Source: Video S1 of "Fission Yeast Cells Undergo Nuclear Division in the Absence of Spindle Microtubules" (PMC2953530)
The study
The authors use the microtubule-depolymerising drug MBC (carbendazim), mutants and live imaging in fission yeast (Schizosaccharomyces pombe), whose mitosis is closed (the nuclear membrane stays intact), to ask what happens to the nucleus and the cell cycle when spindle microtubules are disrupted.

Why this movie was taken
It is the solvent (DMSO) control for a matching film of MBC-treated cells. Cells are cdc11-119 atb2GFP cut11GFP; cdc11-119 is a temperature-sensitive mutation that blocks cytokinesis. They were grown at 25°C, shifted to 36.5°C for 3 h, then filmed at 36°C in minimal medium with DMSO. Atb2-GFP labels α-tubulin (microtubules) and Cut11-GFP labels the nuclear membrane and, at some stages, the spindle pole bodies; both are GFP, shown together in a single greyscale panel. Stated interval 30 s for 20 min; the printed clock runs from 0 to about 19.5 min. Scale bar labelled 5 (unit not printed, presumably µm).

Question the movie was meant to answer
In control cells without MBC, how do the shape of the nucleus and the arrangement of microtubules change over time?

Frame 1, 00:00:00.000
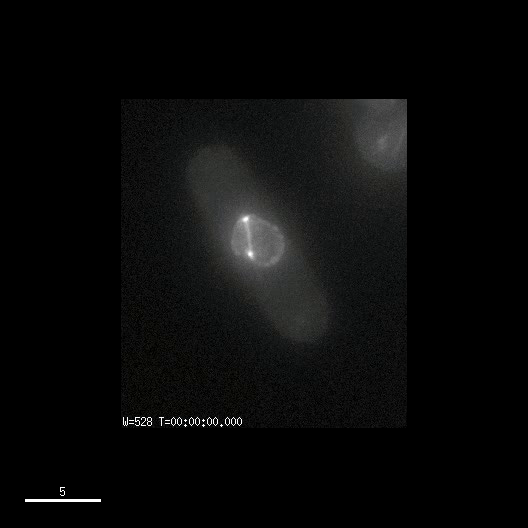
This fission yeast cell is in early mitosis, probably metaphase, with a short spindle inside an intact nucleus. Because mitosis is closed, tubulin enters the nucleus and microtubules grow between two spindle pole bodies set into the nuclear envelope. In wild-type cells the spindle holds a roughly constant length while chromosomes bi-orient; then, in anaphase B, motors slide and lengthen the antiparallel microtubules, and the single nucleus is drawn out and split in two.

Atb2-GFP marks the spindle as one straight bar about 2.4 µm long, ending in two bright poles at or close to the nuclear edge. The poles are probably bright because Cut11, a membrane nucleoporin, gathers there from prophase to mid anaphase to anchor them (PMC5981266), although tubulin shares the label and may contribute. Cut11 also outlines a nearly round envelope about 3.5 µm across, so the spindle has not yet deformed the nucleus much. The rim fades only beside one pole, more likely because that part of the envelope is out of focus than because the membrane is open. No cytoplasmic microtubule array is visible, as expected once tubulin has shifted into the nucleus.

The cdc11-119 block should stop septation, so any nuclear division seen here cannot be attributed to a septum cutting through. With only DMSO present, the film tests how a working spindle reshapes the nucleus, as the baseline for MBC-treated cells.

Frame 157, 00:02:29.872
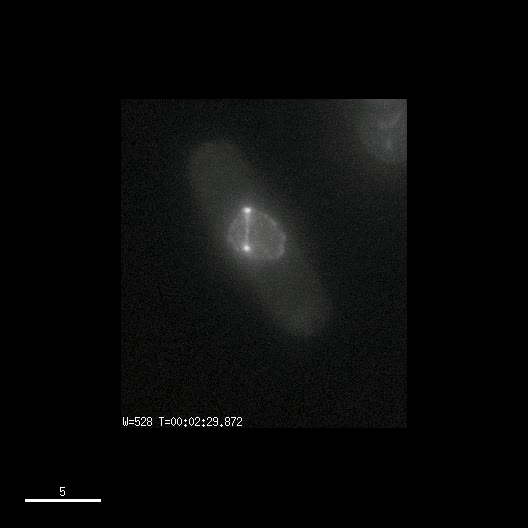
The spindle is holding at near-constant length, which supports the earlier metaphase reading. Over 2.5 min it goes only from about 2.4 to 2.5 µm, whereas anaphase B elsewhere in fission yeast lengthens the spindle by very roughly 0.5–1 µm per minute. Outward sliding by kinesin-5 motors is probably balanced by inward forces, including pull from sister chromatids still joined by cohesin, while kinetochores attach and the spindle checkpoint delays anaphase; neither chromosomes nor motors are labelled here.

The spindle swings by about 10°, mostly in the first 30 s, and ends no better aligned with the cell's long axis. No astral microtubules are visible that could explain this, so passive nuclear movement is as likely as active steering.

The Cut11 outline becomes more angular and slightly peaked at one pole. The spindle may be pushing the membrane locally, but the outline varies from moment to moment, so this is not yet lasting elongation. Near 0.5 min the rim disappears for roughly 1 µm beside the other pole, which sits slightly inside the outline. The rim there is largely recovered by 1–1.5 min and the nuclear haze stays confined, so a tilt of that pole out of focus is likelier than a break in the envelope.

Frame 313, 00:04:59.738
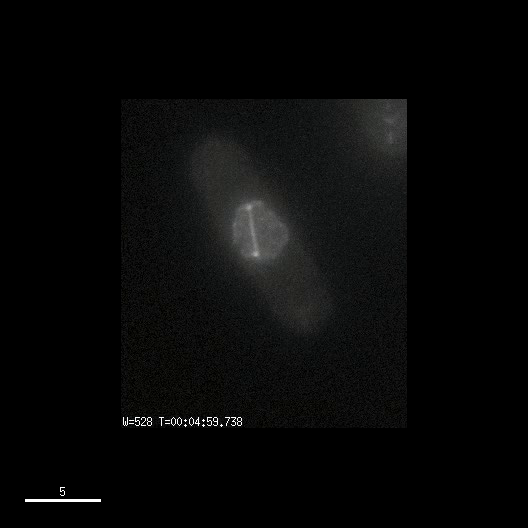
The spindle has moved from holding its length to slow, steady growth, so outward sliding and microtubule growth are probably beginning to outweigh inward forces. Atb2-GFP shows it lengthening from about 2.5 to 3.1 µm. At roughly 0.25 µm/min this is still slower than typical anaphase B, so the cell may be in late metaphase or nearing anaphase; without a chromosome marker, sister separation cannot be judged. A spindle tilting into the focal plane could add some apparent length.

Both poles dim gradually while the envelope signal persists, which argues against bleaching alone. Cut11 may be leaving the spindle pole bodies as its early-mitotic anchoring role ends, although focus could contribute.

The spindle also turns about 10° closer to the cell's long axis, mostly in the last minute, with no astral microtubules visible to explain it. The earlier peak at one pole has relaxed, and the envelope stays continuous and nearly round: the nucleus still accommodates the spindle without being drawn out.

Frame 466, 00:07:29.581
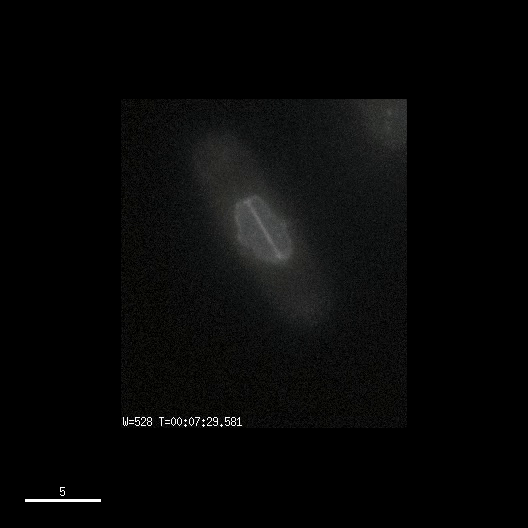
The spindle has probably entered early anaphase B, and the nucleus is now elongating with it. Atb2-GFP shows steady growth from about 3.1 to 4.2 µm, roughly 0.45 µm/min. This is nearly twice the earlier rate, though still just below the usual anaphase B range; without a chromosome marker, sister separation remains unproven. Motor sliding of overlapping microtubules, with growth at their plus ends, probably drives it.

Cut11 shows the near-round nucleus becoming an oval about 5 by 3 µm, still continuous around a spindle reaching both ends. That fits force passing through anchored poles into the envelope. A peak on the flank away from the poles comes and goes, so not every bump is a spindle push.

The spindle turns about 25°, slightly overshoots, then settles along the cell's long axis. As the spindle nears the cell's width, confinement of the lengthening nucleus could guide it; no astral microtubules are visible. The pole spots fade almost to spindle brightness, consistent with continued Cut11 loss.

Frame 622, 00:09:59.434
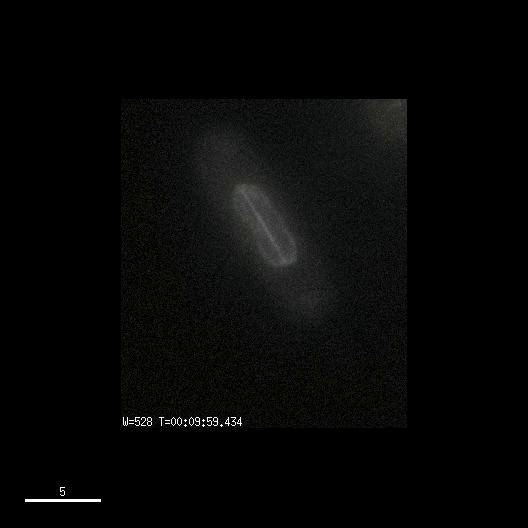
The spindle keeps lengthening and the nucleus is drawn out with it, which strengthens the anaphase B reading. Atb2-GFP shows growth from about 4.2 to 5.5 µm, roughly 0.5 µm/min and now at the low end of the usual anaphase B range. It stays straight, as expected if crosslinkers brace the midzone, where motors probably slide overlapping microtubules apart.

Cut11 outlines a capsule about 6 by 2.3 µm, with the spindle still reaching both ends. The flank bumps flatten within the first minute or so, consistent with stretching taking up slack membrane. Because the nucleus narrows as it lengthens, its volume could stay nearly constant, with only modest extra envelope needed so far. Division into two equal lobes would demand more area. The envelope remains continuous, and there is no clear waist yet.

The spindle axis has stopped turning, probably because the long nucleus is confined along the cell. The poles no longer stand out, consistent with Cut11 having left them, although bleaching or focus may contribute to the general dimming.

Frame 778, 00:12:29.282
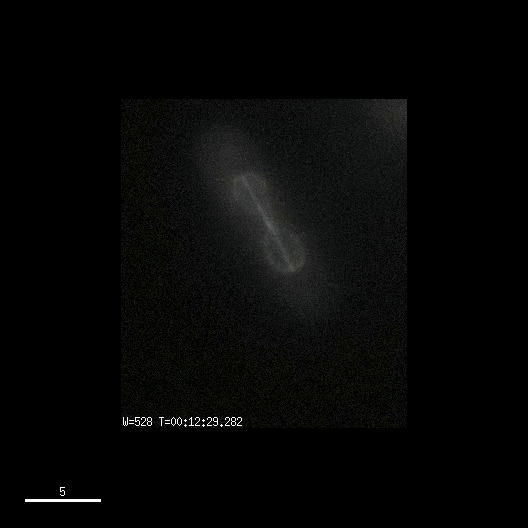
The spindle is now dividing the nucleus into two connected lobes while the cell remains in anaphase B. Atb2-GFP shows steady growth from about 5.5 to 6.9 µm, roughly 0.55 µm/min. The change of shape is later and quicker: Cut11 outlines a capsule until about 11 min, then a waist forms and deepens into a dumbbell by 12.5 min.

The waist lies near mid-spindle, with each pole still at the far end of its lobe. Envelope tension probably draws membrane toward the spindle between the pulled ends, while segregated chromosomes may help keep the lobes round; neither is measured here. Splitting one sphere into two equal ones at constant volume needs about 26% more membrane, probably supplied by the connected ER.

The midzone brightens relative to the spindle ends before the waist is deep, which fits overlapping microtubules there; later the nearby Cut11 may add signal. At the bridge, membrane and spindle cannot be separated, so the two nuclei may still share one envelope.

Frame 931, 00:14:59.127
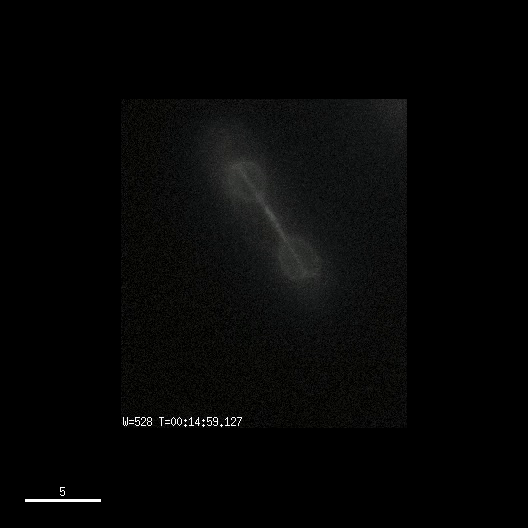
The cell is pushing its two nuclear lobes apart along a lengthening bridge, still in anaphase B. Atb2-GFP shows the spindle growing from about 6.9 to 8.4 µm, roughly 0.6 µm/min, and staying nearly straight, so midzone sliding and microtubule growth probably continue together.

Cut11 shows tapered lobes rounding into near-spheres by about 14 min, while the short neck becomes a thin link about 3 µm long. The link lengthens more than the spindle because the lobes also draw back from it as they round. The lobes are about 2.6 and 2.8 µm across; splitting the original 3.5 µm sphere equally would give 2.8 µm each, consistent with nearly conserved volume and added envelope.

The poles remain near the far sides of the lobes. The signal is stronger along the link than inside the lobes, fitting overlapping microtubules plus, probably, a tight membrane sleeve. With one shared label, neither that sleeve nor its scission can be confirmed, so nuclear separation is not yet shown.

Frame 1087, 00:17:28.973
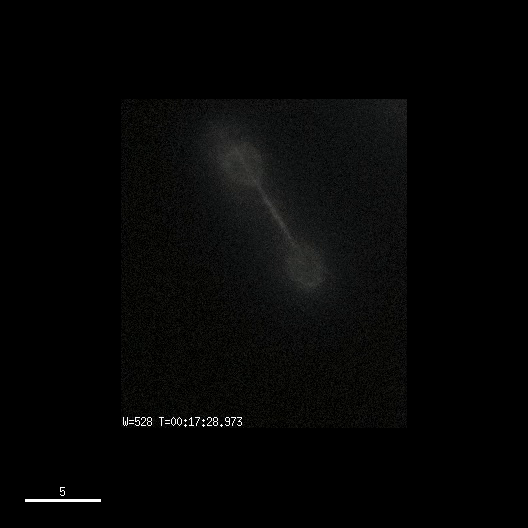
The spindle is still in anaphase B and keeps carrying the two nuclear lobes apart, with no sign of disassembly. The lobe centres separate from about 6.3 to 8.0 µm, roughly 0.65 µm/min. That is close to the earlier spindle rate, so sliding has neither stalled nor clearly sped up. The lobes now serve as the better gauge, because Atb2-GFP becomes hard to follow inside one lobe after about 15.5 min. That end may have tilted out of focus, or its few microtubules may be lost in the lobe's haze, so this does not show spindle loss.

The link lengthens to about 5 µm and stays nearly straight, strongest along its middle stretch. This suggests that a bundled midzone persists and bears the load. The lobes keep roughly their size but become slightly oval along the spindle, perhaps from continued pull, although their Cut11 rims are blurred. Membrane scission remains unresolved.

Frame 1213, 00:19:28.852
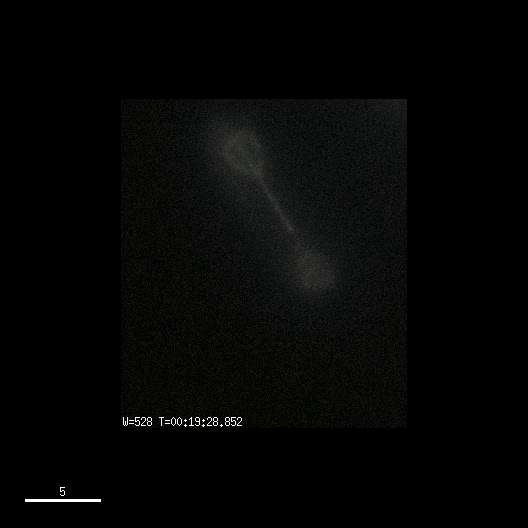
The spindle is still carrying the two nuclear lobes apart in late anaphase B, and the film ends before it disassembles. The lobe centres separate from about 8.0 to 9.2 µm, roughly 0.6 µm/min, so sliding continues at much the same rate, within the error set by the blurred rims.

One lobe becomes a teardrop pointing into the link, as expected if its envelope is still drawn along the microtubule bundle. Near the other lobe, the strong signal stops short, first at about 18 min, less clearly at 18.5 min, then by 1–1.5 µm from 19 min. A weaker signal still lies on the spindle axis across this gap, although haze from the lobe may add to it. Microtubules may be fewer there outside the midzone overlap, or the membrane sleeve may have changed. That lobe is also blurring, however, so tilt out of focus is at least as likely. The lobes keep separating, which argues against a broken spindle, and the gap is not proof of membrane scission.

In this control, a round nucleus became two well-separated lobes within 19.5 min as the spindle lengthened. A septum is not labelled, so the film itself cannot exclude one; the cdc11-119 block makes it unlikely. The timing fits spindle-driven shaping; comparison with MBC tests whether microtubules are required.

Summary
Fission yeast divides its nucleus without dismantling the envelope: an intranuclear spindle, anchored at both ends in the membrane, lengthens and stretches the nucleus from within. At 0 min Atb2-GFP marks a 2.4 µm spindle inside a round, 3.5 µm nucleus outlined by Cut11. Spindle length barely changes until 2.5 min, then grows slowly to 3.1 µm by 5 min while the pole spots, probably Cut11-rich, fade. From about 5 to 10 min, probable anaphase B lengthens the spindle to 5.5 µm; it turns along the cell axis and the nucleus becomes an oval, then a capsule. A waist forms from about 11 min, giving a dumbbell by 12.5 min and two near-spherical lobes on a thin link by 15 min, when the spindle measures 8.4 µm. The lobe centres then part steadily at roughly 0.6–0.65 µm/min and are 9.2 µm apart at 19.5 min. Motor sliding and microtubule growth probably drive this, but neither was measured directly. Spindle disassembly and membrane scission were not seen.

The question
In this control cell, the nucleus goes from round (0–5 min) to a capsule (10 min) to two lobes joined by a link (15–19.5 min). Microtubules form one straight intranuclear bundle; it lengthens along the nucleus and persists in the link. No cytoplasmic array is visible, whereas a neighbouring cell shows filaments, probably microtubules, early in the film. The movie answers the question clearly up to 15 min. It answers it only partly afterwards, because blurring and dimming hide the spindle ends, the shared GFP label cannot separate membrane from microtubules in the link, and filming stops before disassembly. It shows one cell, and correlation alone does not prove that the spindle shapes the nucleus. In the matching MBC film (Video S2) no spindle bar is visible. The nucleus bulges irregularly from about 10 min, yet narrows and forms two unequal lobes only about 4–5 µm apart by 35–40 min. The spindle therefore probably gives speed, symmetry and distance, but a visible one is not needed to make two lobes.

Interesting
1. The early spindle lies about 0.7 µm off-centre (0–2.5 min) and moves toward the middle as it grows. A short rod with both ends held in a round envelope must form such a chord, though the nucleolus or chromatin might also displace it. The position is clear in this plane; the cause is moderately likely. Test: 3D imaging with nucleolar and chromatin markers, and anchoring mutants.

2. The spindle turns about 25° onto the cell axis between 5 and 7.5 min without visible astral microtubules. Confinement of the elongating nucleus could guide it, but faint asters or drift remain possible; elsewhere, asters emerge in early anaphase B and may be single microtubules (PMC6468777). Confidence is moderate. Test: image many cells with brighter tubulin, and vary cell width or spindle length.

3. The waist appears quickly at 11–12.5 min, although the spindle lengthens steadily. The envelope may reach a tension or membrane-supply threshold, or segregated chromatin may shape the lobes. Because the MBC-treated nucleus also narrows, a process independent of the spindle may contribute. Timing is fairly sure; mechanism is a guess. Test: alter lipid synthesis, label chromatin, or cut the spindle by laser before and after 11 min.

